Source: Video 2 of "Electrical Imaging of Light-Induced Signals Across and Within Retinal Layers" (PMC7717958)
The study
The authors place vertical slices (500 µm thick) of adult C57BL/6J mouse retina, cut side down, on a CMOS microelectrode array (4,225 electrodes, 16 µm spacing, about 1 mm² sensor). They flash light onto the photoreceptor layer through a 45° mirror and record local field potentials while varying flash duration and background.

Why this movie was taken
It shows one condition, printed in the frame as control, 160 ms, local background: a small 490 nm flash (100 × 30 µm) on an equally small dim background, without drug. This is a voltage map, not a microscope image; each small square presumably is one electrode. Red is positive extracellular voltage (read as cell hyperpolarization), blue is negative (depolarization); colour scale -0.17 to 0.12 mV. The printed clock runs from 0 to 800 ms in 161 frames, so about 5 ms per frame; 0 ms is probably light onset, but this is not stated. Slice outline, layers and flash position are not marked.

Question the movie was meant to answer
How does extracellular voltage change across the slice over time around a brief local flash, and where?

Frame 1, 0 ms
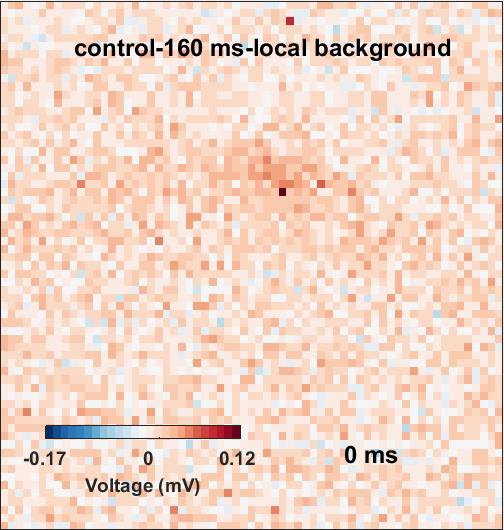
The retina here is cut in cross-section, so photoreceptors, bipolar cells and ganglion cells lie side by side on the electrodes and each layer's currents can be read as local voltage. In darkness, rods and cones carry a steady inward current through cGMP-gated channels and keep releasing glutamate. From other work, light lowers cGMP, closes those channels and hyperpolarizes the photoreceptors. Glutamate release then falls, ON bipolar cells depolarize through mGluR6 and TRPM1, OFF bipolar cells hyperpolarize, and amacrine and ganglion cells respond downstream. The experiment asks where and when these steps appear when a small patch of photoreceptors, already lit by an equally small dim background, receives a brief flash.

At 0 ms the slice is close to rest. Most sites sit within about 0.01 mV of zero (zero on this scale is a pale tint; white is already about -0.025 mV), and no layered pair of positive and negative bands has formed. Only one patch, roughly 130 µm along the retina, stands out, at about +0.02 to +0.03 mV. In companion recordings of the same paper, the same early positivity stays local under a wide background, fills a whole curved layer when the full field is flashed, and is much weaker for a 10 ms flash. It therefore follows the flash rather than the background. It could be an overshoot left by a previous flash or an effect of filtering; one frame cannot decide. The isolated extreme sites, without graded neighbours, are probably faulty electrodes rather than cells.

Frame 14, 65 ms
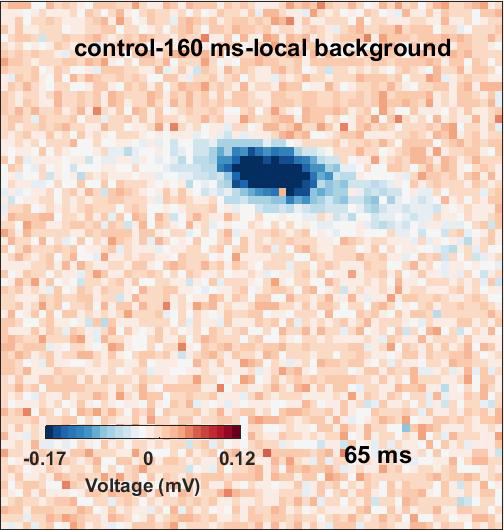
Retinal neurons in one small region are probably depolarizing together as the light response reaches cells beyond the photoreceptors. The weak positive patch fades and turns negative from about 30 ms, read as depolarization, reaches about -0.09 mV by 45 ms and is at least -0.17 mV by 65 ms, where the scale clips. If 0 ms is light onset, the flash is still on, and the lag fits phototransduction plus the mGluR6-TRPM1 step in ON bipolar cells. Amacrine and ganglion cells excited by bipolar glutamate could also supply the inward current. No clear positive photoreceptor band is visible.

Weaker negativity extends to both sides in a thin, curved band, at about -0.03 to -0.05 mV within 300 µm and already faintly, near -0.02 mV, out to both edges of the array. The flanks start some 15-20 ms after the focus, but near and far flanks start within about 5-10 ms of each other. That fits signalling along the retina, possibly by inner plexiform amacrine cells, or scattered light reaching distant photoreceptors; passive current spread could contribute.

The patch's disappearance argues against a fixed baseline offset.

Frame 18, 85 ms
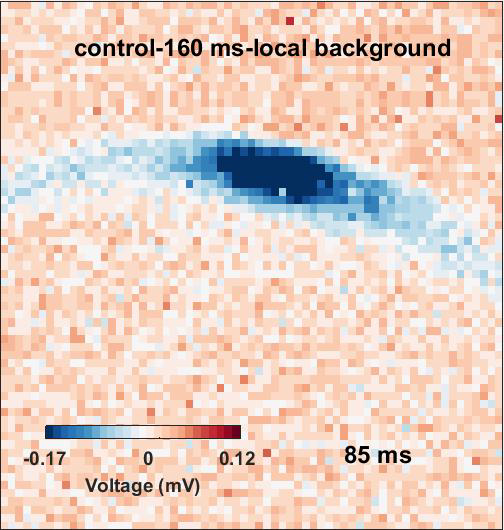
Depolarization is still building and recruiting more of the same curved band of retina. The clipped core lengthens from roughly 160 to 240 µm along the band but thickens only by an electrode or so. Clipping hides the voltage inside the flashed region, so only its margins and flanks show that inward current is still growing.

The flanking band strengthens on both sides, to about -0.07 to -0.09 mV at 150-250 µm and -0.05 mV near the array edges some 500 µm from the core. Distant sites were already faintly negative at 65 ms, so this is a graded rise, weaker with distance, rather than a sharp travelling wave. Passive spread alone should blur across layers too, so cells in the flanks are probably active. Amacrine cells or gap-junction-coupled AII cells could carry the signal sideways. Scattered light is an equally serious candidate: the background is local, so flanking rods should be darker-adapted and more sensitive, and dim light evokes smaller, slower responses.

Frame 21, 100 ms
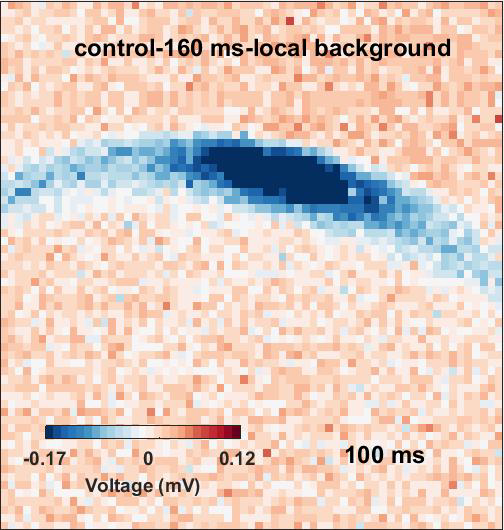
Inward current is still building along the same band of retina, so depolarization has not yet peaked anywhere the map can resolve. The clipped core lengthens from about 240 to 300 µm, gaining roughly two electrodes at each end while staying about the same thickness. That is probably cells at its margins crossing the scale limit as they depolarize further, rather than a wave moving outward. Voltage inside the core is hidden by the limit, so the flashed cells themselves can no longer be followed.

The flanks deepen together out to both array edges, by a similar proportion near and far and with no advancing front, which strengthens the reading of a graded response. It still cannot separate lateral signalling from rods responding slowly to scattered light. On one side the deepest flank sites form a strand only one or two electrodes thick, fitting current drawn mainly within a narrow sublayer.

Tissue just beyond the core's convex edge looks slightly more positive, perhaps return current or photoreceptor hyperpolarization, but the change is close to noise. If 0 ms is light onset, the flash is still on.

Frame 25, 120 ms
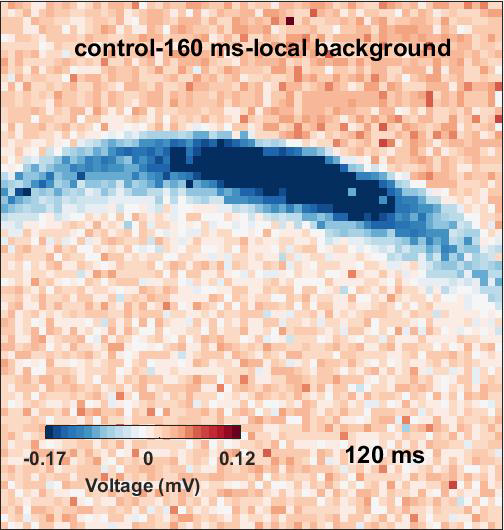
Retinal cells are still being recruited along the same band, and the response has not peaked. The clipped core lengthens from about 300 to 460 µm while thickening by an electrode or so at most. At both ends small islands reach the limit first and then merge with the core, as expected if cells deepen locally rather than pass a front along. The flanks darken in parallel, to about -0.09 mV even 350-500 µm away, and one small spot near an array edge now clips. Amacrine or AII coupling and scattered light both remain possible.

Positivity beyond the band's convex side grows steadily, to about +0.01 mV and most clearly next to the core, so it now looks more than noise. If that side is outer retina, as natural curvature suggests, photoreceptor hyperpolarization probably contributes, along with return current. Loss of photoreceptor dark current could also add negativity near their terminals.

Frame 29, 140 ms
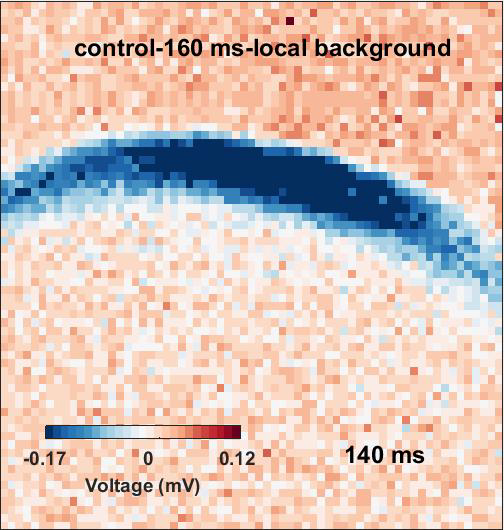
Depolarization is still spreading to more cells along the curved band, and the response has not visibly peaked. The continuous region at or beyond the scale limit now spans about 600 µm, up from 460, roughly six times the flash's longer side. Both flanks deepen, to about -0.11 to -0.12 mV near the array edges, and some sites clip ahead of the continuous core, which again favours locally growing, graded responses over a travelling front. The core stays about 90-100 µm thick, enough to include several retinal layers.

The gain is larger on one side, where new clipped sites form a thin strand along the band's convex edge. If that edge faces the photoreceptors, current through TRPM1 channels on ON bipolar dendrites could contribute, though the thick slice blurs depth.

Positivity strengthens a little on the convex side, while tissue just inside the concave side slips slightly below rest, to about -0.015 mV. Volume conduction from the band is the simplest reading of that concave change.

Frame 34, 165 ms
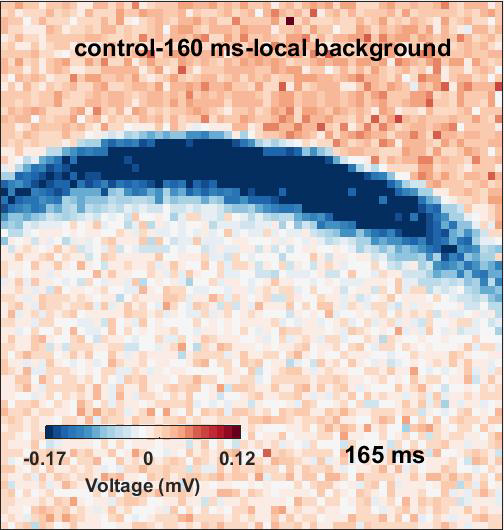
Retinal neurons farther from the flash are still depolarizing, but growth is becoming uneven. The region at the scale limit lengthens from about 600 to nearly 800 µm. Most of this gain is on one flank, where strongly negative islands fill in by about 155 ms before expansion slows. The opposite flank adds only a few electrodes. The core barely thickens. The flanks 350-500 µm away still deepen, to about -0.13 to -0.15 mV, so these cells have not peaked; the flashed region stays hidden beyond the limit.

Tissue on the concave side falls below rest, to about -0.02 mV close to the band and less over the next few hundred micrometres, while the convex side stays positive. Such broad, faint change probably reflects volume conduction. If the concave side faces the ganglion cells, this polarity resembles the ERG a-wave and fits loss of photoreceptor dark current; ON bipolar current alone would favour the opposite polarity. Slice orientation is unmarked, so this remains tentative.

If 0 ms is onset, the flash ended 5 ms ago, too recently for downstream cells to show its offset.

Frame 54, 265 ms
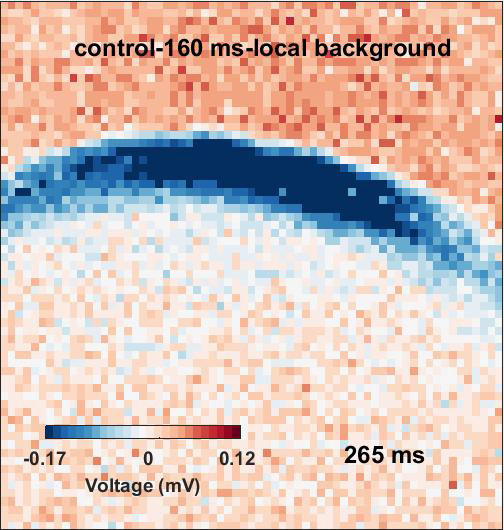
Depolarization in the band peaks and begins to decline, while a slower voltage change on both sides of it settles at its maximum. The clipped region reaches its greatest extent at about 180-215 ms, when it spans most of the array, then shrinks from both ends. Its continuous part is now nearly 600 µm long. The flanks 350-500 µm away recover from as much as -0.16 to about -0.10 to -0.13 mV; whether the flashed region is weakening too is hidden by clipping. If 0 ms is onset, the decline starts about 40-60 ms after the flash ends and fits returning glutamate closing TRPM1 channels. Amacrine inhibition or TRPM1 desensitization could also contribute.

The convex side rises to about +0.025 mV and the concave side settles near -0.027 mV, and both hold there while the band shrinks, so they probably are not just the band's return current. The positivity hardly falls out to 300 µm from the band, more than the thickness of a mouse retina, so much of it must be field spreading outside the tissue. If the convex side is outer retina, slowly recovering rods could sustain this polarity. Müller cells could add to it as subretinal potassium falls, the source of the ERG's slow PIII, which in other work shares the photoreceptor signal's polarity (PMC2946398).

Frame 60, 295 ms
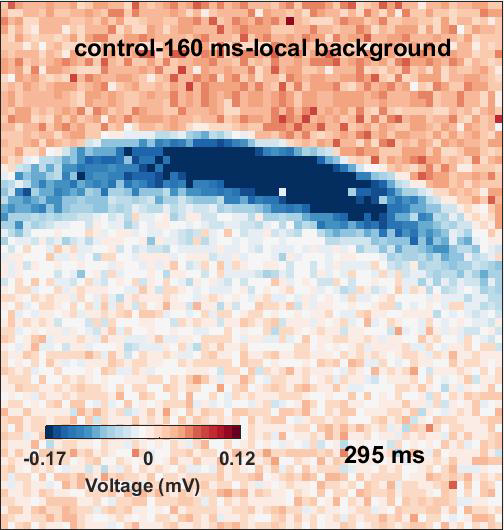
Retinal neurons along the band are repolarizing steadily, and the light response is decaying more slowly than it rose. The continuous clipped core shortens from nearly 600 to about 460 µm in 30 ms, while growth over that range took roughly 20 ms. Both ends break into scattered clipped sites before falling below the limit, and the flanks fade together. This looks like graded local decay, roughly the reverse of recruitment, rather than a retreating front. The core's convex margin thins by about an electrode, while voltage at its centre remains beyond the limit.

Slow rod recovery is a probable limit on this decline: in other work, rods must shut off transducin and phosphodiesterase before cGMP and glutamate release return. The convex-side positivity and the concave-side negativity, each about 0.025-0.03 mV, stay unchanged while the flanks recover. That shared persistence, with opposite signs on the two sides, still suits a slower photoreceptor or Müller-cell component, though slice orientation is unmarked.

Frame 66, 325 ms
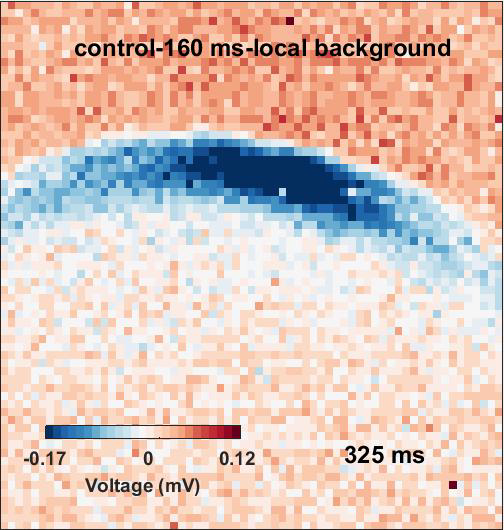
Retinal neurons along the band keep repolarizing, and the strongest sustained depolarization is drawing back toward the presumed flash site. The clipped core shortens from about 460 to 350 µm in 30 ms, roughly twice as long as growth over that range took. Both ends break up while the flanks pale together, which fits graded recovery limited by slow rod shutoff. The focus remains beyond the scale limit, so decay at the centre is not established here.

Outside the band nothing recovers yet. Convex-side positivity holds near +0.025 mV and concave-side tissue stays near -0.027 mV, even though the flanks have lost about a third of the voltage they had at 265 ms. The two sides therefore behave like opposite poles of one slow source that outlasts the flank response. If the convex side is outer retina, this polarity matches the ERG's a-wave and slow PIII, so rods with their dark current still shut off, or Müller cells responding to low subretinal potassium, are the likeliest sources. The concave change does not follow the flanks, so volume conduction from the band cannot explain all of it.

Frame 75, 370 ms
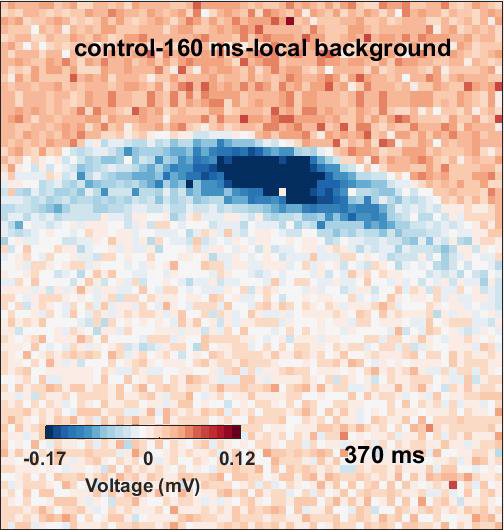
Depolarization keeps shrinking toward a compact focus, probably near the flashed patch, as cells along the band repolarize. The clipped core shortens from about 350 to 220 µm in 45 ms, still about twice as long as growth over that range took. It keeps nearly its full thickness, so activity is being lost mainly along the retina. Both ends drop below the scale limit and the flanks pale, to about -0.10 mV at 150-250 µm and -0.05 mV near the array edges, with the strongest current lasting longest where it began.

On one flank, the convex half of the band fades first, leaving a stronger strand in its middle and concave half. If the concave side is inner retina, bipolar terminals or amacrine cells may be outlasting more distal currents. The slow voltage gradient across the band, positive outside and negative inside, would produce part of the same asymmetry, and slice depth or tilt could mimic it. That gradient has barely weakened: the convex side is near +0.022 mV and the concave side near -0.026 mV, consistent with a slower photoreceptor or Müller-cell signal.

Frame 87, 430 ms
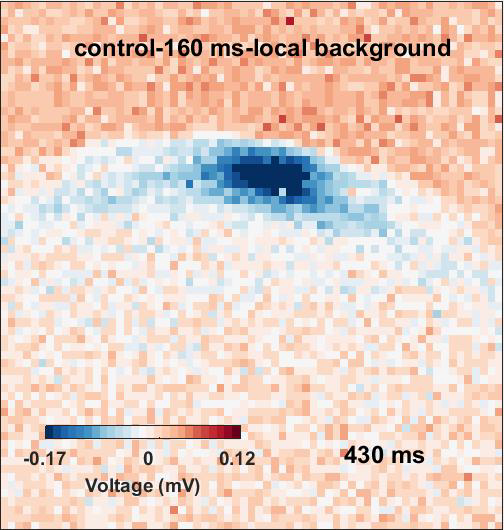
Retinal neurons far from the flash are close to rest and nearer flanks are well on the way, while cells at the presumed flash site stay strongly depolarized. The clipped core shortens from about 220 to 160 µm in 60 ms, roughly four times as long as growth over that range took, and for the first time in the decay it also clearly thins, by one or two electrodes. The focus may recover more slowly because its rods caught the most light: in other work, half-recovery of mouse rods lengthens with flash strength (PMC3144249). A uniform decay from a higher, clipped peak could look similar.

The flanks fade to about -0.06 mV at 150-250 µm and about -0.026 mV toward the array edges. The stronger strand on one flank weakens too, but what remains on both flanks lies mainly in the middle and concave half, modestly supporting longer-lasting inner-retinal current there. Convex-side positivity and concave-side negativity both begin to weaken, by about a quarter or more from their peaks, so the slower photoreceptor or Müller-cell component is probably starting to recover.

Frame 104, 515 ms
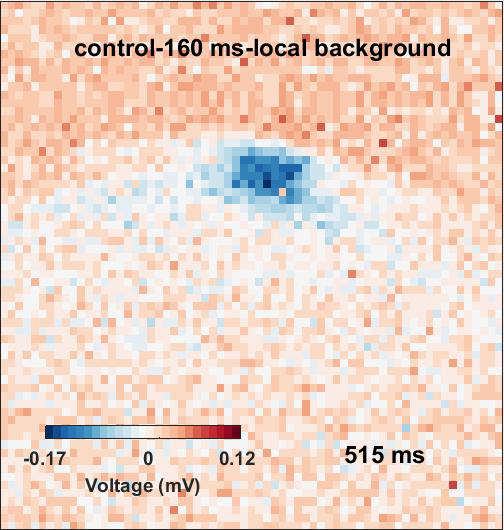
Cells at the presumed flash site are now clearly repolarizing, the first direct evidence of decay at the center. The clipped core breaks into patches by about 460 ms. By 515 ms only one or two sites remain at the limit, with most of the focus between -0.10 and -0.14 mV. Its strongly negative footprint narrows only slightly, staying about 150 µm along the retina with fairly steep ends, while both flanks fall almost to rest. A single smooth hill decaying uniformly should look more peaked, so this plateau favors a distinct population under the 100 µm flash, whose brightly lit rods probably recover late.

A faint tail on one flank lies toward the concave side, again hinting at longer-lasting inner-retinal current. The positivity beyond the convex edge and the negativity beyond the concave edge both fall to roughly half their peaks, in step with each other, so the slower photoreceptor or Müller-cell component is recovering.

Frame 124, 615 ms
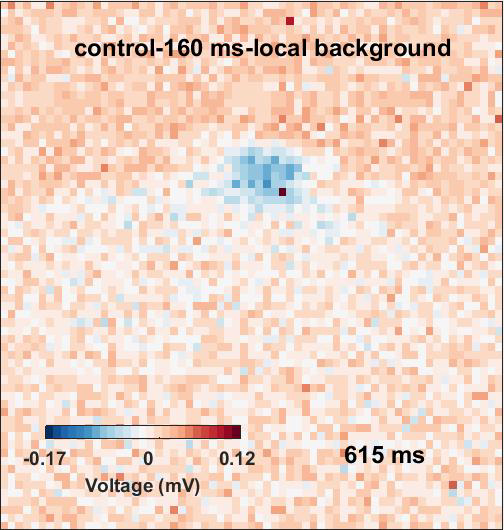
Cells at the presumed flash site are repolarizing together, in place. Their median voltage falls from about -0.125 to -0.085 mV, a loss of around a third in 100 ms, steadily and without a second dip. The focus remains about 140-150 µm wide at half its depth along the retina, not far from the flash's 100 µm. This further supports a local population that recovers late. The background should have light-adapted its rods, which speeds recovery in other work, so the extra flash light probably outweighs that effect. The decay's time constant here is roughly 200-270 ms. In other work, the saturated responses of mouse rods recover with a dominant time constant of about 170-200 ms, set by phosphodiesterase shutoff (PMC2946398). The similar pace suggests that returning glutamate is gradually closing TRPM1 channels.

The flanks are at rest, with only traces of the faint concave-side tail. Convex-side positivity has dropped to about a third of its peak and the concave-side negativity has weakened alongside it, so the slower photoreceptor or Müller-cell component is largely recovered. One electrode at the core's edge jumps nearly to the positive limit while its neighbours fade smoothly, so it does not report cells reliably.

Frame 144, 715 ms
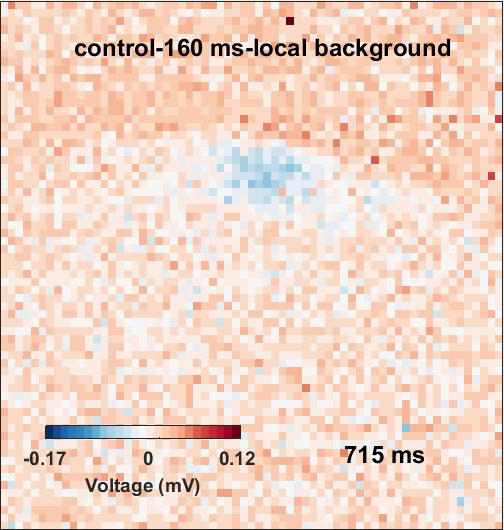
Cells at the presumed flash site are still depolarized, and their recovery has stalled. The focus fades from about -0.085 to -0.06 mV by about 680 ms and then stays level. It keeps nearly the same footprint, so these cells recover in place. Slow rod shutoff and the return of glutamate probably set the earlier decay, but they do not by themselves explain a plateau.

Beside the focus, the convex half of both flanks moves from rest to weakly negative, about -0.01 to -0.015 mV, after about 680 ms, faintly redrawing the band against the more positive tissue beyond it. Because these sites were already at rest at 615 ms and now pass below it, weak renewed inward current is more likely than the end of a positive overshoot. The same current at the focus could be opposing its decay and producing the plateau. The change is coherent across many electrodes but still close to noise, so its cellular source is uncertain.

Convex-side positivity holds at about a quarter of its peak, so the slow photoreceptor or Müller-cell component has mostly, but not fully, recovered.

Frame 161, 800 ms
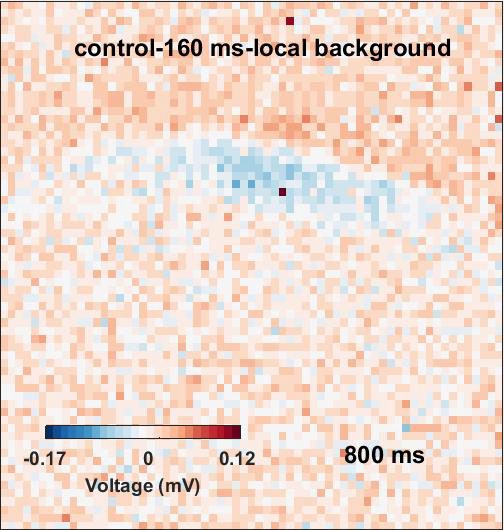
Retinal neurons along the whole band are depolarizing again, in a weak second phase that starts before the first has fully decayed. Negativity returns along the same curved band and reaches both array edges, becoming clear by about 760 ms and still growing at 800 ms. The flanks reach about -0.02 to -0.05 mV, slightly stronger on one side. Unlike the first response, this one fades little with distance: most of the band has lost about 0.02-0.025 mV since 615 ms, at 200 and at 500 µm alike, again without a clear front. The focus does not deepen but stays level near -0.06 mV, as if new inward current balances continuing decay.

Flank sites now pass well below rest, so this is not the end of a positive overshoot. A common baseline drift would not follow the band, although filter ringing could. In a companion recording with a 10 ms flash, a similar weak negativity returns at about the same clock time, only at the flash site, although the first response there ended far earlier. Timing is therefore not set by when the first response decays, which weakens a simple OFF-pathway rebound or release from amacrine inhibition. A slow AII-bipolar network oscillation or a processing effect remain possible; the map cannot separate them. Convex-side positivity stays at about a quarter of its peak.

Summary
In retina, light lowers photoreceptor cGMP, closes cation channels and reduces glutamate release, so ON bipolar cells depolarize through TRPM1 and excite amacrine and ganglion cells. This pathway is known from other work; the map shows only its summed currents.

Near rest at 0 ms, one region carried a weak positive patch. There, negativity read as depolarization appeared from about 30 ms and reached the scale limit by 65 ms. A curved band was by then faintly negative out to both array edges; it deepened, and the region at the limit spanned nearly 800 µm by 165 ms. Extent peaked at about 180-215 ms, then shrank more slowly than it had grown, probably limited by rod shutoff. The flanks were almost at rest by 515 ms, while the presumed flash site left the limit only at about 460-515 ms and then lost a third of its voltage in 100 ms. A slower pair of signals, positive beyond the band's convex edge and negative beyond its concave edge (each about 0.025 mV), held from about 200 to 360 ms and fell together to about a quarter of peak or less by the end. Weak negativity returned along the whole band from about 700 ms and was still growing at 800 ms.

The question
The movie answers partly. Location and timing along the retina are clear: a focus about 100 µm thick turns negative first, the flanks follow some 15-20 ms later and deepen in graded fashion without a visible front (65-165 ms), and they recover before the focus (295-515 ms). Opposite, slower voltages develop on the convex and concave sides and outlast the flanks.

Peak amplitude is hidden by clipping. Which layers and cells produce each signal is not shown, because orientation, layers and flash position are unmarked and no drug is applied. Flash onset at 0 ms is assumed; a companion recording with a 10 ms flash turns negative at nearly the same clock time, so the clock is tied to flash onset rather than its end. A single condition cannot show how duration or background matters.

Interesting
First, the response extends about 500 µm from the focus, yet the flanks recover earlier. Scattered light on darker-adapted rods, or amacrine and AII coupling, could explain this. In companion recordings, a wide background cuts the flanks to about -0.07 to -0.12 mV while the focus still nearly reaches the limit, a 10 ms flash leaves the flanks almost silent, and in a connexin-36 knockout slice the response fades within about 300 µm although distant retina there responds to full-field light. The first two fit scatter, the third fits coupling, but the knockout response is also weaker. I am confident of the pattern, not the cause. Meclofenamic acid on the same slice would test gap junctions, and GABA and glycine blockers would test amacrine inhibition.

Second, convex-side positivity and concave-side negativity stay at their maximum while the band shrinks (265-370 ms) and then decline in parallel. If the convex side is outer retina, this matches the polarity of photoreceptor and Müller-cell (slow PIII) signals. I am moderately confident it is a separate component. L-AP4 would silence ON bipolar cells, barium would block Müller potassium channels (as in PMC2946398), and histology would fix orientation.

Third, weak negativity returns along the band at about 700-800 ms, nearly evenly with distance. It also returns at this time, at the flash site only, after a 10 ms flash whose first response ended much earlier, which weakens a simple OFF rebound. Oscillation or filter ringing remain possible, so confidence in a cellular cause is low. Longer recordings, unfiltered traces and an OFF-pathway glutamate blocker would help.

